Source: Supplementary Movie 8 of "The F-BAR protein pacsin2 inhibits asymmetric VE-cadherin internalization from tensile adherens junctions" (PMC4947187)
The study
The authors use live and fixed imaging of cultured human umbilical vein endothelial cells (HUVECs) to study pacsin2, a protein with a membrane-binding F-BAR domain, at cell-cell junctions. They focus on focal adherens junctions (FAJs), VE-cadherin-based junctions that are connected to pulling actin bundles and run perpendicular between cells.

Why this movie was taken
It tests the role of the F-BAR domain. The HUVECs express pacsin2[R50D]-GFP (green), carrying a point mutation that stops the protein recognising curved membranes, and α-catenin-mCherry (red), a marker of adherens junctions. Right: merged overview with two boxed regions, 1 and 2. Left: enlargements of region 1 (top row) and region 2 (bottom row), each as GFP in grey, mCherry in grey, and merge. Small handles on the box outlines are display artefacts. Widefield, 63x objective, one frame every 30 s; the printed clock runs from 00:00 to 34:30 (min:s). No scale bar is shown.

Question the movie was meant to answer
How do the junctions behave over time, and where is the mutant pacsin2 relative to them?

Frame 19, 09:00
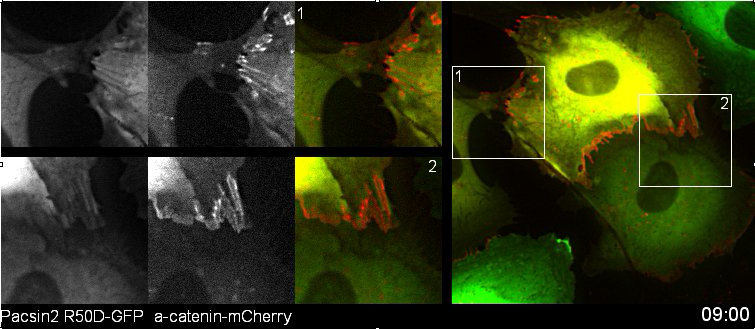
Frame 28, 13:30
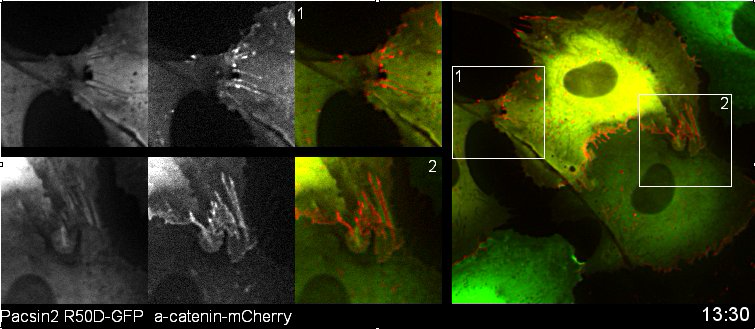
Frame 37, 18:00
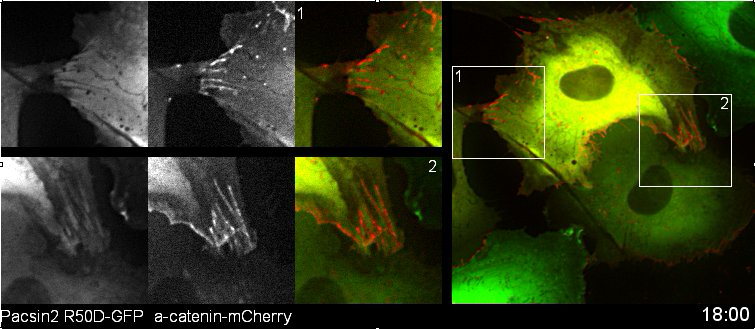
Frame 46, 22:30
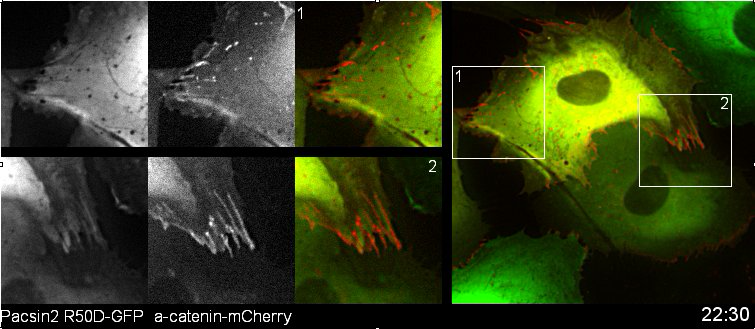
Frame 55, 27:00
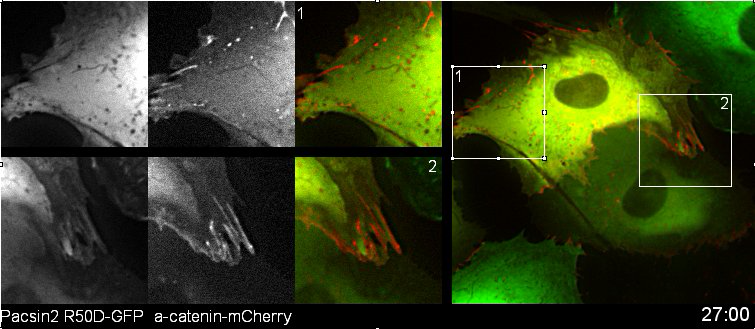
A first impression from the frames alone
A bright branched α-catenin structure persists for about 25 min where no labelled partner cell is visible. Seen: bright α-catenin clusters lie here while the left neighbour's thin sheet reaches this corner. After that sheet withdraws (about 09:00), a compact streak, often Y-shaped, remains to 34:30. It stays in roughly the same place while new lamella spreads past it and the bridge contact moves away. Established: α-catenin at a junction normally needs cadherin held by a partner, and free cadherin clusters usually disperse or are internalized. Inference: it may be a torn-off piece of the neighbour's membrane still bound, a contact with an unlabelled cell, or a partner-free cluster stabilised by actin. The notes do not mention it. A torn remnant would mean that losing a neighbour does not erase the junction.

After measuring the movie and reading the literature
A junction mark outlives its visible neighbour
In one blood-vessel cell, a bright patch of junction protein stays for about 24 minutes or more after the visible neighbour has pulled away and becomes branched for part of that time; the movie cannot tell whether it touches another lobe of the same cell, a torn-off fragment or an unseen cell.

The cause of this structure could not be tested: there is no membrane label, phase contrast, z-section or matched wild-type case, and it is 1 structure in 1 movie.

When an endothelial cell lets go of its neighbour, the shared junction is usually expected to be dismantled or swallowed. Here one patch of α-catenin stays. It begins as one of a chain of bright spots along the left neighbour's thin sheet. A gap opens at about 03:30-04:30, and the last tether goes at 10:30-11:00. The patch remains to 34:30, with 2.4-3.5 times its local background through frame 47, against 1.9-2.0 for other junctions. So the persistence is seen. The release time of 09:00 is inexact. The Y shape is one stage: a round patch, a streak, a branched line from about frame 32, then a smaller object whose area (68-82 px) is near that of the streak (53-71 px). Part of the enlargement is merging with ruffle.

My leading reading, at only 32%, is contact between two lobes of one cell beside the old junction. Ruffles of the lower lamella reach the upper lobe as the branches appear, and GFP is raised over the patch at frames 14-31. Several measurements go against it. Axis alignment with the corner is 61% of 49 frames within 30 degrees in a restricted search chosen after an unrestricted one gave 47%. It is worst, 43%, while the structure is lengthening. The tip ends 17.7 px from the corner, against 6.7 at first. The GFP excess fades to 1.05, and the two lobes differ in colour ratio.

A bound fragment of the neighbour is almost as likely: VE-cadherin with catenins is known to be pulled into adjacent HUVEC, and the source paper counts 9% of internalised vesicles as taken from neighbours. An unlabelled or second cell is also possible.

In the five other movies, on sampled frames, 0 of 5 show this event and 3 of 5 show persistent compact spots, so persistence itself looks ordinary. The paper uses Movie 8 to show that the mutant is not recruited, and the figures opened do not show this structure. The nearest paper opened is PMC3946293. What remains is one description of a patch that outlives its visible neighbour and is branched for a time. Differently coloured membranes and phase contrast would decide between the readings.

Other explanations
A. Torn or engulfed neighbour membrane still bound, 30%. For: it starts in the chain of spots along the neighbour's sheet and parts from it; VE-cadherin trans-endocytosis with catenins is published in HUVEC; the source paper scores 9% of vesicles as taken from neighbours. Against: it lengthens and branches for a time, whereas Movie 12 remnants become round; the later shrinkage weakens this objection.

B. Contact with an unlabelled, dim or second labelled cell, 24%. For: a dim band at upper left reads R 4-12, G 6-18 above background (the background was a fixed estimate), suggesting dim cells; the lobes' colour ratios differ; mosaic and sparse labelling are used in the paper's other experiments. Against: by eye no dim boundary meets the structure after frame 23. The upper-left dark area is 6.2/2.3 at frame 25, but low signal cannot exclude an unlabelled cell.

C. Partner-free cluster held by actin, ruffle fold, integrin adhesion or vesicle cluster, 13%. For: ruffles, raised GFP, long-lived spots elsewhere. Against: it changes into a branched line rather than separate vesicles. Not tested by any marker.

D. Display or bleaching artefact, 1%: seen in both panel and overview.

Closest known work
PMC3946293 (opened by passage), nearest: VE-cadherin trans-endocytosis in HUVEC and other cells, with p120 and β-catenin, driven by actomyosin. Same: junction material moves out of the contact into the other cell. Differs: donor origin proven by colour there, untested here; vesicles there, a temporarily branched line here.
PMC4947187, the source (opened): exo-endocytosed VE-cadherin about 9% of vesicles; junction material internalised to vesicles.
PMC7815704 (opened by passage): lamellipodia overlapping adjacent cells form VE-cadherin plaques. Same: overlap builds a plaque. Differs: between neighbours.
PMC8110786 and PMC13404086: abstracts only, not opened.
From memory only, not found: single-cell self-contacts forming transient cadherin junctions removed by membrane fusion. PMC3639391 could not be opened.
Left as new: only the one-event description of a patch that becomes branched after its visible neighbour leaves. The search cannot show that self-contact junctions are unreported.

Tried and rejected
Panel-only tracking lost the structure at the clipped panel edge and switched objects. Unrestricted corner search: 31 degrees, 47% within 30, wrong edges; the restricted version still misplaced some corners, for example frames 30 and 36. Red/green ratio as identity test: ranges overlap between the left neighbour (0.78-0.94) and upper lobe (0.83-0.95), and the lower lamella differs from the upper lobe, so it neither identifies nor supports one cell. Movies 6 and 7: branched or bright junctions, but with other cells in contact or no clear detachment. Self-contact searches returned nothing relevant.

